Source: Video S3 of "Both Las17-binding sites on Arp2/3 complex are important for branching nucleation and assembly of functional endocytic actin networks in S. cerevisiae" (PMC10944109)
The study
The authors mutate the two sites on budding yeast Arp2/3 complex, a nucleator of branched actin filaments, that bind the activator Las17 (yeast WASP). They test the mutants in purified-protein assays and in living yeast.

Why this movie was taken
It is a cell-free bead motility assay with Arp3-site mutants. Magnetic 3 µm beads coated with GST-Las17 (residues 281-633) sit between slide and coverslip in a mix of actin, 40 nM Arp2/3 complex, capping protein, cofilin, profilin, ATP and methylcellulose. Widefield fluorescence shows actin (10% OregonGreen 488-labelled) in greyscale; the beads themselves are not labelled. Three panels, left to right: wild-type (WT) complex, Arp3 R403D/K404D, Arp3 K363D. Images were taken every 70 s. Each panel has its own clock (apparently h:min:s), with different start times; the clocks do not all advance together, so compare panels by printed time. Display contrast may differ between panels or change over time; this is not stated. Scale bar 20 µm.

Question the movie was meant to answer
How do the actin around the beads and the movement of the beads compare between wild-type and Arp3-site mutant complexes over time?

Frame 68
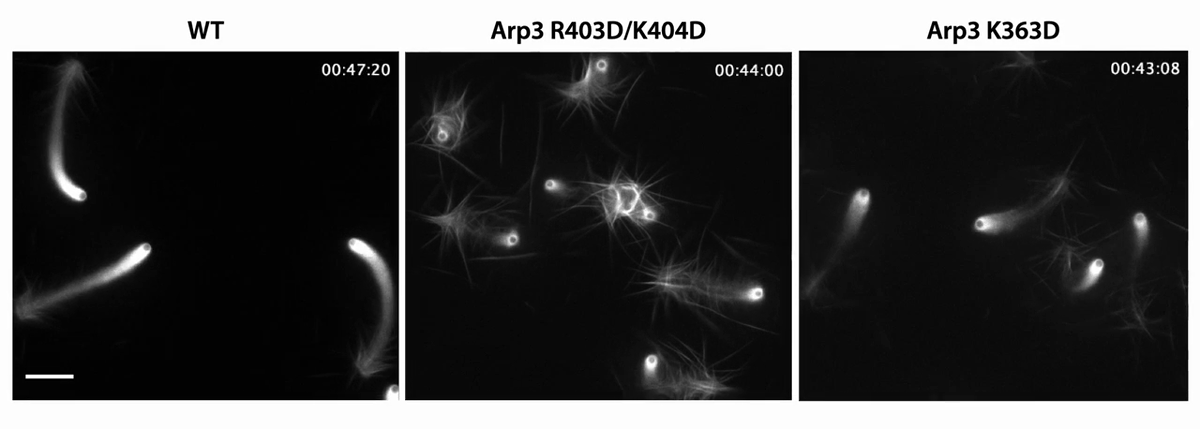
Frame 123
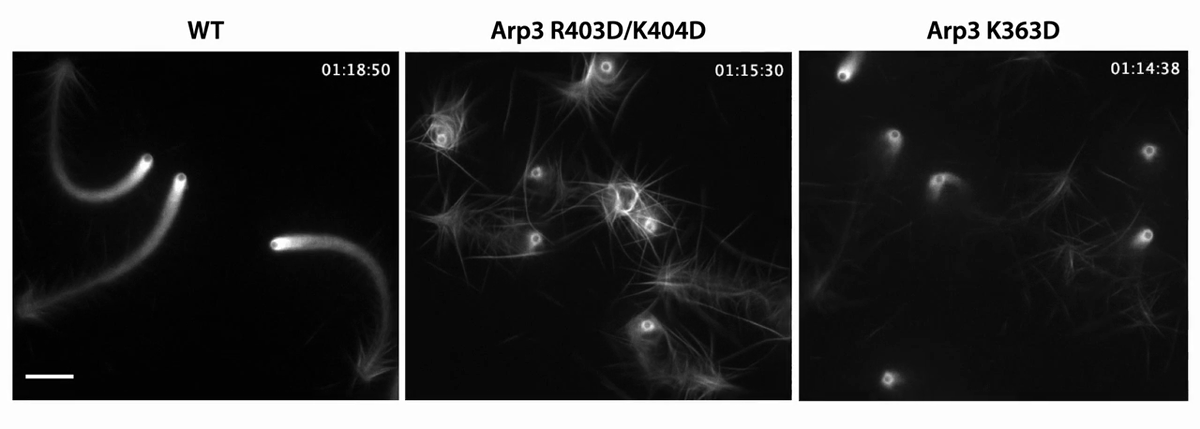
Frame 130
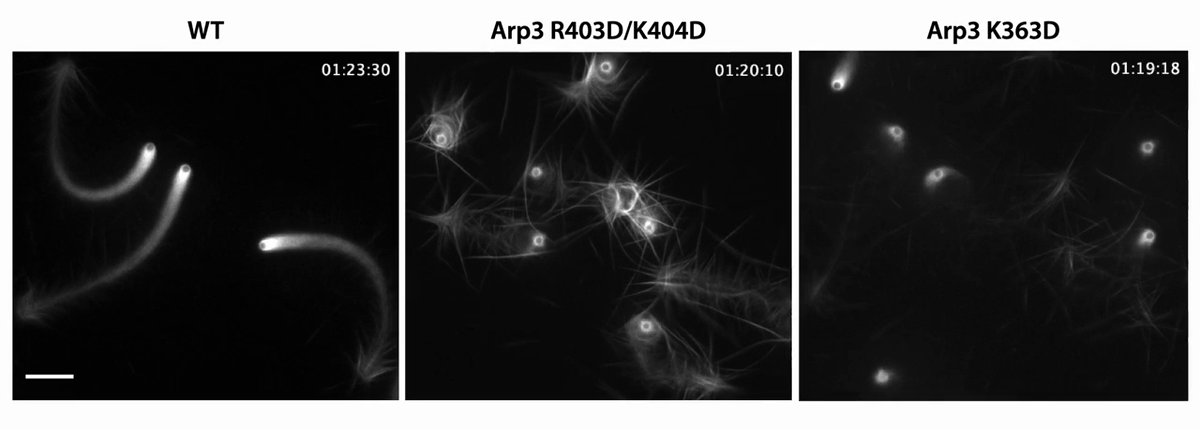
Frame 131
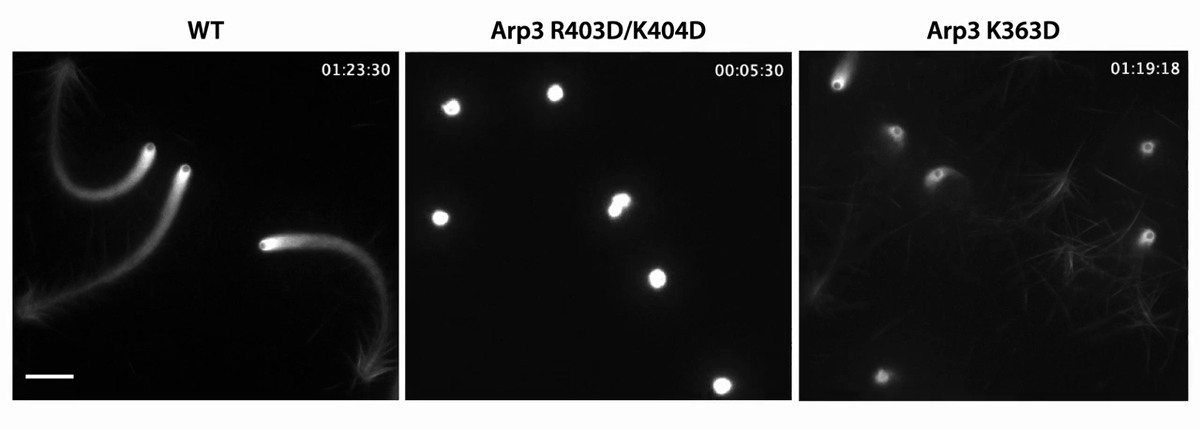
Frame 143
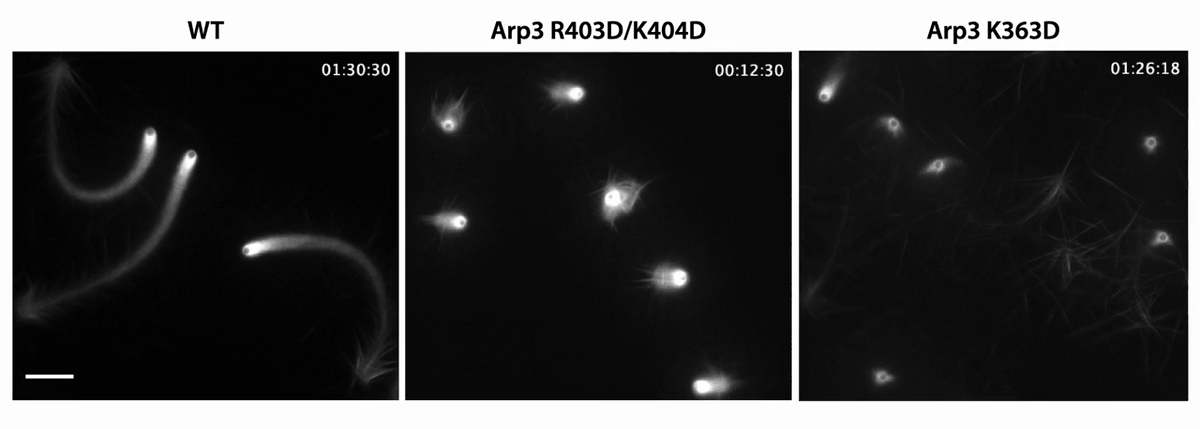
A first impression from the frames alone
The oldest actin outlasts younger tail: origins stay as spiky asters while the tail laid down later fades. Seen: in K363D the mid-tail between aster and bead fades almost away by 1:08-1:26 while asters near the original shells stay visible. Wild-type origins also keep splayed fibres while the tail next to them dims. Inference: fading is not a simple function of filament age. Two actin populations with different turnover seem to share one chamber with cofilin: branched tail that is dismantled and bundled, sparsely branched shell remnant that resists. Methylcellulose bundling, loss of cofilin access, or regrowth of freed filaments could protect the remnant. The notes use tail fading as an age read-out, and this limits that reading.

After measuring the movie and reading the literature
Oldest end of actin tails outlasts younger tail
When a bead drives away on a tail of actin, the actin it built first remains as a spiky, brighter end while the tail built just after it grows dimmer, in normal controls as well as in mutants.

The test that would settle the cause, decay of raw intensity with labelled cofilin and Arp2/3, cannot be run on this video. What follows is a confirmed pattern with an inferred mechanism.

A bead coated with Las17 first builds an actin shell, breaks out, and leaves a tail that records time: the far end is oldest. With cofilin present one might expect that end to vanish first. It does not. In K363D the asters at the old shells remain at 1:26 while the tail beside them has become a faint line. In 11 of 11 measured tails, six here and five in Video S4, the origin ends brighter than the dimmest younger tail; two of the eleven are technically compromised. Wild type shows it too, so it is not a mutant-only effect. In the clearest K363D tail the origin fell from 24.6 to 18.4 between 40 and 86 min, while a segment laid at 28 min went from 131 at 30 min to 6.2.

Does the origin also decay differently, or does it only start with more actin? The evidence is divided. At matched age the origin-to-tail ratio rises in four of four tails tested, three of them clean, against one shared curve. But late in Video S4 the wild-type origin and dimmest tail lose nearly the same fraction (81 v 77-82%, 81 v 77%, 82 v 76%), one wild-type tail here shows no late difference, and a second K363D tail is mixed. The display gamma is unknown and the early signal is clipped.

At equal brightness and clock time, older actin fades more slowly. This speaks against chamber chemistry or present density alone, but any fast-then-slow decay would produce it.

The reader's two separate populations are not shown. Late fading grades along two tails. A safer account is that tails lose a diffuse part and leave a bundled residue, most of it where the first actin was built. Net regrowth is not seen; drifting away of mid-tail fibres remains open.

The paper reports bundles at the middle and back of tails and proposes buffer and methylcellulose as the cause; Fig 6B shows a splayed end. I found no plot of persistence against deposition time. Bundling with fascin slows cofilin, and dense networks outlast sparse ones, though there the oldest edge breaks first. The persistence of the first-built end is a modest new case of a known kind.

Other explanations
1. Origin starts with more actin; the same two-phase decay everywhere (~25%). For: ratios exceed 1 at age 20; S4 late losses nearly equal; it also predicts the brightness-matched result, so that test does not reject it. Against: rising age-matched ratios, 4 of 4 tested, 3 clean, subject to gamma; not run in S4. Early values are clipped, so starting amounts cannot be read.

2. Density self-protection or local cofilin depletion (~15%). For: PMC6417862, dense parts survive where sparse parts go. Against: at equal brightness the older part fades more slowly, 7 of 7 matched tails, one mis-registered. Brightness averages bundles and gaps, so it is only a proxy.

3. Regrowth feeding the asters (~5%). Against: totals fall in K_B and K_D. Balanced exchange is untested.

4. Mid-tail fibres drift away instead of depolymerising (~8% as main cause, likely contributor). For: loose fibres nearby. Against: wide-box signal also falls 121171->29950, but bead glare leaves too, so this is weak.

5. Artefact (~2% for the end-state order). Bleaching and contrast act on both ends at once; one exposure setting in Methods. Registration error does inflate WT top.

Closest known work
Nearest opened: PMC6417862 (passages). Same: reconstituted branched actin with ADF/cofilin, where survival depends on density and local cofilin, and dense parts outlast sparse ones. Differs: long bundles absent, and disassembly occurs at the trailing, oldest edge.

PMC10944109 (source, opened): same tails and bundled back ends, no persistence by position.
PMC10949937 (opened, passages): fascin bundles bind cofilin ~15x slower and two-filament bundles fragment ~9x slower; no comet tail.
PMC3281059 (opened, passages): Mg2+ bundles actin in motility assays with 0.25% methylcellulose; origin persistence not addressed in the passages read.
PMC10638096 (review, opened, passages): ageing networks are remodelled; cites Gressin 2015 on architecture dependence, not opened and possibly closer.
PMC2738636 (search hit, not opened): actin shell symmetry breaking.

Left as new: within one tail, the first-built end remains brighter than the younger tail beside it, 11 of 11 tails measured.

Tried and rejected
One common decay curve: disfavoured by age-matched ratios but NOT excluded, because S4 late losses are nearly equal. Brightness-matched test: kept only against density, since a shared two-phase decay predicts it too. Two discrete populations: not supported. Net aster regrowth: not seen. Mutant-only effect: rejected, WT shows it. Discarded strips: K_C beyond ~15 px, K_D beyond ~50 px, WT right at 50-90 px (other objects); S4 WT-left disc at the panel edge, replaced by a masked strip. WT top rates are downgraded for mis-registration.

